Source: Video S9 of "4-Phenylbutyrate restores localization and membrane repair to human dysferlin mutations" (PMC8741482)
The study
Dysferlin is a muscle membrane protein involved in membrane repair; its loss causes muscular dystrophy. The authors test whether 4-PBA changes localization and function of mutant dysferlin in cultured cells and mouse muscle.

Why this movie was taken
It belongs to a set of four comparing wild-type (C57BL/6NJ) and dysferlin-mutant MMex38 (L1360P) fibres with vehicle or drug. By file order this is a wild-type fibre treated with 1 mM 4-PBA in culture for 24 h; no label in the frames confirms this. Fibres were isolated from extensor digitorum longus (EDL) muscle with collagenase and filmed in calcium-containing PBS. Green is FM1-43, a dye that normally does not cross the membrane; uptake into the fibre is the readout. The membrane is hit with a 405 nm laser for 5-10 s; the white arrow presumably marks the target site. Single confocal view, 190 frames, about 1.1 s apart, starting before wounding. Scale not given.

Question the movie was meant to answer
After laser injury, how does the dye signal in and around the wounded fibre behave over time?

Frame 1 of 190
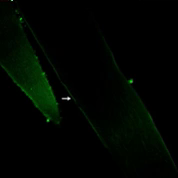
Two mouse EDL muscle fibres lie side by side, and the wider one, whose edge the arrow marks, is probably the one to be wounded. Each fibre is a single long, multinucleated cell enclosed by the sarcolemma, a bilayer that keeps millimolar calcium outside and also excludes FM1-43. The dye fluoresces strongly only once it enters lipid, so an intact fibre shows a stained outer leaflet around a dark interior. A tear would let dye reach the abundant internal membranes, such as sarcoplasmic reticulum and mitochondria, and brighten there until the hole closes. In other work, incoming calcium triggers that closure, with dysferlin, annexins and MG53 helping to bring membrane to the wound and form a repair cap. The laser will test how quickly this fibre, presumably wild-type and 4-PBA-treated, reseals.

For now the target fibre appears sealed: a thin stained sarcolemma, evenly bright at the arrow, borders a nearly black interior. A short stretch of membrane just beyond the arrow is already much fainter than the rest, probably because it folds or tilts out of the focal plane; it predates any wound. Faint signal toward the fibre's opposite side may be dye in T-tubules, which open to the outside, or surface membrane grazed by the optical section. The neighbour's tapered end already glows throughout and carries bright surface blebs or debris, so it probably leaked during isolation, although a grazing section could contribute.

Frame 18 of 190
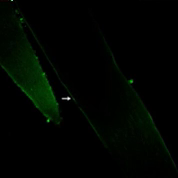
The target fibre begins to gather FM1-43 in its sarcolemma at the arrow, the first sign that the laser has struck. The membrane there stays steady for about 10 s, then brightens from about 11 s onward and is roughly 40% brighter by 19 s, while the intact sarcolemma further along loses about 10%. Such a local, sudden gain against general fading is not flicker or bleaching. Dye at the arrow also begins to gather at about this frame in the companion fibres, so the pulse probably came just before. The dye could be staining membrane at a small breach, or vesicle membrane the fibre is adding to the surface as calcium enters.

The cytoplasm beneath stays nearly black, so the internal membranes deeper in the fibre gain no detectable dye and any hole must be small or closing fast.

The haze toward the opposite side dims by nearly a third. That weighs against a leak through the fibre and fits bleaching or a slow focus change in dye held in T-tubules or grazed surface membrane. The neighbour's glowing end also dims slightly, so any dye entry there probably came mostly before filming.

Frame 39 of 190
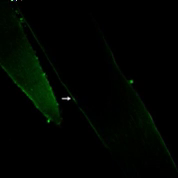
The target fibre keeps concentrating FM1-43 at the wound site through about 42 s. The spot at the arrow brightens by about another third, to nearly twice its starting level, and more than doubles in length along the sarcolemma, while intact membrane further along fades. Yet the spot grows no thicker than the membrane around it, and the cytoplasm beneath stays nearly black. The dye is therefore accumulating at the surface and not filling the sarcoplasmic reticulum and mitochondria inside. This fits a small lesion at which the fibre is packing extra membrane as it seals. In laser-wounded human myotubes, extensions of the sarcolemma and compacted internal vesicles form a dense lipid plug at the hole (PMC7409186). A fold raised by the laser could look similar.

The neighbour's interior dims gradually, as does the target's haze on the far side. Bleaching or slight focus drift probably explains both. In the neighbour, any continuing dye entry is evidently too slow to outweigh that loss, which fits a leak that happened mostly before filming.

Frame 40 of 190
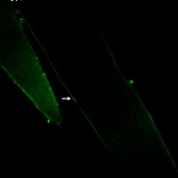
The target fibre does not visibly change over this single 1.1 s step. Its sarcolemma still carries FM1-43 as a thin line, the bright streak at the arrow neither grows nor spreads inward, and the cytoplasm beneath it stays nearly black. The faint haze along the far side, the bleb or debris attached there, and the neighbour's stained interior also hold steady, with differences no larger than frame-to-frame flicker.

One second is enough for dye to begin staining membranes just under a large open hole, so about half a minute after dye began to gather the fibre probably has no substantial breach, at least in this optical plane. The interval is too short to show whether the surface build-up has stopped.

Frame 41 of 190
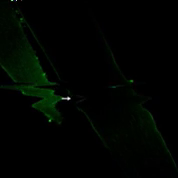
Neither fibre has really torn or buckled here. Separate cells jump sideways together, in the same direction and by similar amounts, first strongly and then in smaller swings, while their parts scanned before and after keep their positions. Because the confocal image is built line by line, a brief jolt of the whole sample or the scanner probably drew these zigzags. A twitch triggered by calcium entry fits poorly: it should begin in the wounded fibre, and two unconnected fibres would not be expected to swing in step and settle within one scan.

The target fibre shows no FM1-43 entry: its cytoplasm stays nearly black, and the neighbour's interior does not brighten. The sarcolemma at the arrow lies within the distorted lines, so its apparent gap cannot be read as a breach. The jolt is also unlikely to be the laser pulse, because dye had already been building at the arrow for about half a minute.

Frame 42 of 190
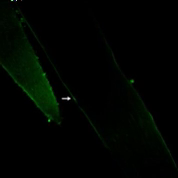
Both fibres are back in essentially their earlier outlines within one scan, about 1.1 s later, which supports the reading that the zigzags came from a jolt to the sample or scanner. A real tear or a calcium-driven contraction would probably have left a shortened, displaced or leaking fibre, yet the neighbour's tapered end and the target's edges return to place, and even the bleb or debris on the far side stays attached.

The target fibre still keeps FM1-43 out of its interior. Its sarcolemma is again traceable past the arrow, with the bright streak still there, slightly dimmer than before the jolt, and the cytoplasm beneath it nearly black. The small loss of brightness probably reflects a tiny shift in position or focus. The fainter stretch just beyond the streak was present before any wound, and no dye gathers inside it, so a fold or tilt out of the focal plane is likelier than an open hole. The jolt has therefore neither reopened the wound site nor visibly added to it.

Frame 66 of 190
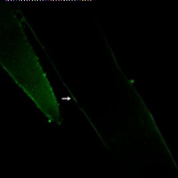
The target fibre stops adding dye to its wound site: about 60 s after the streak at the arrow first brightened, it is no brighter or longer than just after the jolt. The cytoplasm beneath stays nearly black, with no patch of dye building or spreading inward. A rise over the first half-minute followed by this plateau is what closure of a small lesion would produce. In laser-wounded human myotubes, micrometre-sized holes reseal in about 80 s (PMC7409186), a similar pace. An unsealed hole should by now have stained the sarcoplasmic reticulum and mitochondria beneath it. Sealing is still an inference, because the hole itself is never resolved.

The faint stretch of sarcolemma just beyond the streak persists without leaking. It was there before wounding, so it is a stable fold or tilt and not a mark of the laser.

The target's far-side haze fades by about another third and the neighbour's tip gains no signal, consistent with continued bleaching or drift and not new leakage.

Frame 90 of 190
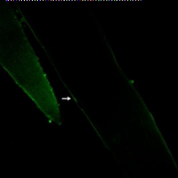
The target fibre's barrier still holds nearly 90 s after dye began to gather at the arrow. The streak there becomes slightly brighter and longer, by roughly 10%, while the intact sarcolemma further along fades a little. Part of the gain appears in a single video-refresh step, so its true timing is uncertain. It stays as thin as the membrane, and the cytoplasm beneath remains nearly black, so the small gain is surface membrane or a little more dye in the patch and not dye filling the interior.

In other work, wild-type mouse fibres halt dye entry quickly after laser wounding, whereas dysferlin-deficient fibres do not (PMC3362551). A persistent surface patch without inward spread fits the first pattern. The faint stretch beside it stays put without leaking.

The neighbour's tip barely changes, while the weakly stained part furthest from the tip brightens slightly. Slow focus drift or redistribution of dye already inside could do this.

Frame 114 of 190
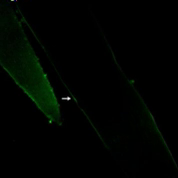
The target fibre's wound site does not visibly change over these 26 s, nearly two minutes after dye began to gather there. The bright streak neither brightens, lengthens nor spreads inward, and the cytoplasm beneath the arrow stays nearly black. An open hole would keep feeding dye to the internal membranes, so this flat course means there is no sustained leak in this plane and the slight gain seen at frame 90 is held, not growing.

After the early rise, such a steady streak is best read as a stable patch over a small, closed lesion. The signal does not identify what closed it, so it is not in itself evidence of dysferlin-dependent repair or of a 4-PBA effect. The faint stretch beside the streak also persists without leaking, which still favours a fold or tilt of the membrane.

The neighbour's tip holds nearly steady and its far part is marginally brighter, so there is no sign of a strong renewed leak.

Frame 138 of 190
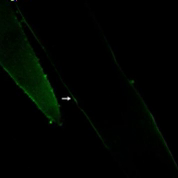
The target fibre still keeps FM1-43 out of its interior about 140 s after dye began to gather at the arrow. Its cytoplasm beneath the arrow stays nearly black, and the surface streak and the faint stretch beside it hold their size and place, with no more than a few per cent change in dye. No lasting hole remains in this plane, and the patch shows no sign of being shed or taken back into the fibre.

The neighbour's dye stays strongest near its tapered end, but the contrast along the fibre softens slightly: the tip dims by about 2% while the part furthest from it brightens by nearly a tenth, as does the fibre's outer edge there. No bright front travels up from the tip. Brightening of edge and interior together fits this part tilting into focus, although dye that entered earlier could also be spreading slowly among internal membranes. Neither reading requires a continuing leak.

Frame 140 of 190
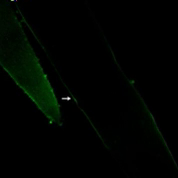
Neither fibre visibly changes over these 2.2 s, and the target fibre still keeps FM1-43 out of its interior a little over 140 s after dye began to gather at the arrow. Its sarcolemma stays a thin stained line, the bright streak at the arrow neither grows nor spreads inward, and the cytoplasm beneath it remains nearly black. The neighbour's interior varies only within frame-to-frame flicker, and no dye front advances from its tapered end.

An open hole could begin staining the membranes beneath it in this time, so no new breach is apparent in this plane. Such a short, quiet interval adds little to the longer plateau: it confirms that the barrier is holding over a wound site that gathered dye early and then stabilised.

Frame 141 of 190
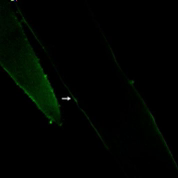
Neither fibre visibly changes over this 1.1 s step, and the target fibre still keeps FM1-43 out of its interior. Its sarcolemma remains a thin stained line, the streak at the arrow does not extend inward, and the cytoplasm beneath it stays nearly black, so the internal membranes there are gaining no detectable dye. The neighbour's stained interior shifts slightly in texture and brightness all at once, as a refresh of the compressed video would do, and no front of dye advances from its tip, so this is not a renewed leak.

The step therefore shows only that the target's barrier holds in this plane over the stable surface patch. It says nothing new about dysferlin or 4-PBA.

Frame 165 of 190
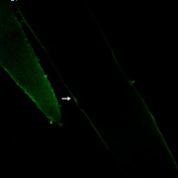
Neither fibre changes much over these 26 s, and the target fibre still keeps FM1-43 out of its interior nearly 170 s after dye began to gather at the arrow. The streak there gains at most a few per cent and does not spread inward, and the cytoplasm beneath it stays nearly black. The fibre also keeps its shape. A hole left open in calcium-containing PBS would probably cause local contraction or clotting of the contractile apparatus, so the absence of both dye entry and shortening argues against a lasting breach.

In other studies, wild-type mouse fibres stop taking up dye soon after laser wounding, whereas dysferlin-deficient fibres do not (PMC3362551). This fibre shows the first pattern on a small scale: an early local rise at the surface, then a near-plateau. That fits fast resealing of a small lesion without demonstrating which protein did it, or a 4-PBA effect.

The neighbour's far part brightens very slightly while its tip dims, with no dye front between them, consistent with focus drift or slow spreading of dye taken up earlier.

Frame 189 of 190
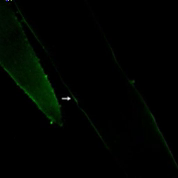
The target fibre does not visibly change over these 26 s and still keeps FM1-43 out of its interior more than three minutes after dye began to gather at the arrow. Dye there stays in a short streak along the sarcolemma, the cytoplasm beneath it remains nearly black, and the fibre neither shortens nor bulges. The neighbour's stained interior also holds steady within flicker, so its earlier dye load is not growing.

Across the recording, then, the fibre answers the presumed laser pulse with a surface patch of dye at the arrow that nearly doubles in brightness within about half a minute and then levels off, without the inward spread that would mark an open wound. The lesion was probably small and closed before much dye reached the internal membranes, as a repair-competent fibre could manage. Membrane disturbed by the laser without a true hole, or deeper entry outside this plane, cannot be excluded. The final state fits an intact barrier after 4-PBA, but only comparison with the vehicle and mutant fibres could reveal any drug effect.

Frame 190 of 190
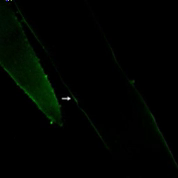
Neither fibre visibly changes over this last 1.1 s step, and the target fibre ends the recording with FM1-43 still excluded from its interior. Dye stays in the short streak of sarcolemma at the arrow, and the cytoplasm beneath it remains nearly black. Along the opposite side, the faint band just inside the membrane keeps its width and brightness within flicker, as expected for dye in T-tubules or obliquely sectioned surface membrane and not a front moving inward. The neighbour's stained interior is equally steady.

The movie's answer is therefore a local rise followed by a near-plateau: dye gathers at the marked site from about 11 s, reaches nearly twice its starting level within half a minute, and then changes little, without measurable uptake into the cytoplasm in this plane. That fits efficient resealing of a small lesion in a presumably wild-type, 4-PBA-treated fibre. Resealing is still inferred, because no hole is resolved and dye too weak for the display's black level would be missed.

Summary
The sarcolemma separates millimolar outside calcium from the contractile interior and keeps FM1-43 out. A tear lets dye reach the internal membranes, where it fluoresces until the hole closes; in other work, calcium entry triggers closure, with dysferlin's help. Here the target fibre, presumably wild-type and 4-PBA-treated, held an even line of dye at the arrow for about 10 s. From about 11 s (frame 11) the membrane there brightened, nearly doubling by about 42 s and lengthening along the surface, while intact sarcolemma further along faded by about a quarter. The laser pulse probably came just before this rise. At about 44 s (frame 41) both fibres were drawn into matching zigzags and recovered within one scan, so a jolt to sample or scanner is likelier than contraction, and it came too late to be the wounding. The streak then changed little, with a slight further gain, to the end at about 208 s. It stayed as thin as the membrane, the cytoplasm beneath stayed nearly black, and the fibre kept its shape. Meanwhile the target's far-side haze almost disappeared, and the neighbour's tip dimmed while the part furthest from it slowly brightened.

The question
After the presumed injury, dye at the wound site rose for about 30 s and then nearly levelled off, confined to a surface streak, with no spread into the cytoplasm. This fits quick closure of a small lesion. The pulse is not marked and no hole is resolved, so resealing is inferred; laser-disturbed membrane without a hole, or deeper entry out of plane, could also fit. In the three companion movies dye at the arrow also starts to gather around frames 11-14, which supports that timing. In the one that is by file order the untreated mutant, the dye patch keeps growing and pushes deep into the fibre until the end, a pattern never seen here. In other work, wild-type mouse fibres quickly halt dye entry and dysferlin-deficient ones do not (PMC3362551). One fibre cannot show a 4-PBA effect, and wild-type fibres are expected to repair without it.

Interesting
1. The streak appears at the arrow after a flat baseline and persists on the sarcolemma. It could be a small repair patch holding dye in added membrane; in human myotubes, sarcolemmal extensions and packed vesicles form such a plug (PMC7409186). I have moderate confidence, since a laser-raised fold would look similar. Z-stacks with labelled dysferlin or annexin, and calcium-free controls, would test it.

2. The neighbour's tapered end is stained throughout, yet it does not visibly hypercontract in calcium-containing PBS. It may have leaked and resealed during isolation, or the section may graze folded membrane at its tendon end. I am moderately sure the dye entered before filming if it is internal. The part furthest from the tip brightens by about half while the tip loses about a quarter, which could be focus drift or slow spreading of internal dye. A calcium indicator, an impermeant nuclear dye and z-stacks would separate these.

3. The target's far-side haze falls by more than nine-tenths while its surface line persists. If the haze is T-tubule dye, slow exchange with the bath could let it bleach faster than the surface restains. Confidence is low, since a focal plane moving off grazed surface membrane fits too. Local photobleaching recovery, with and without detubulation, would test this.

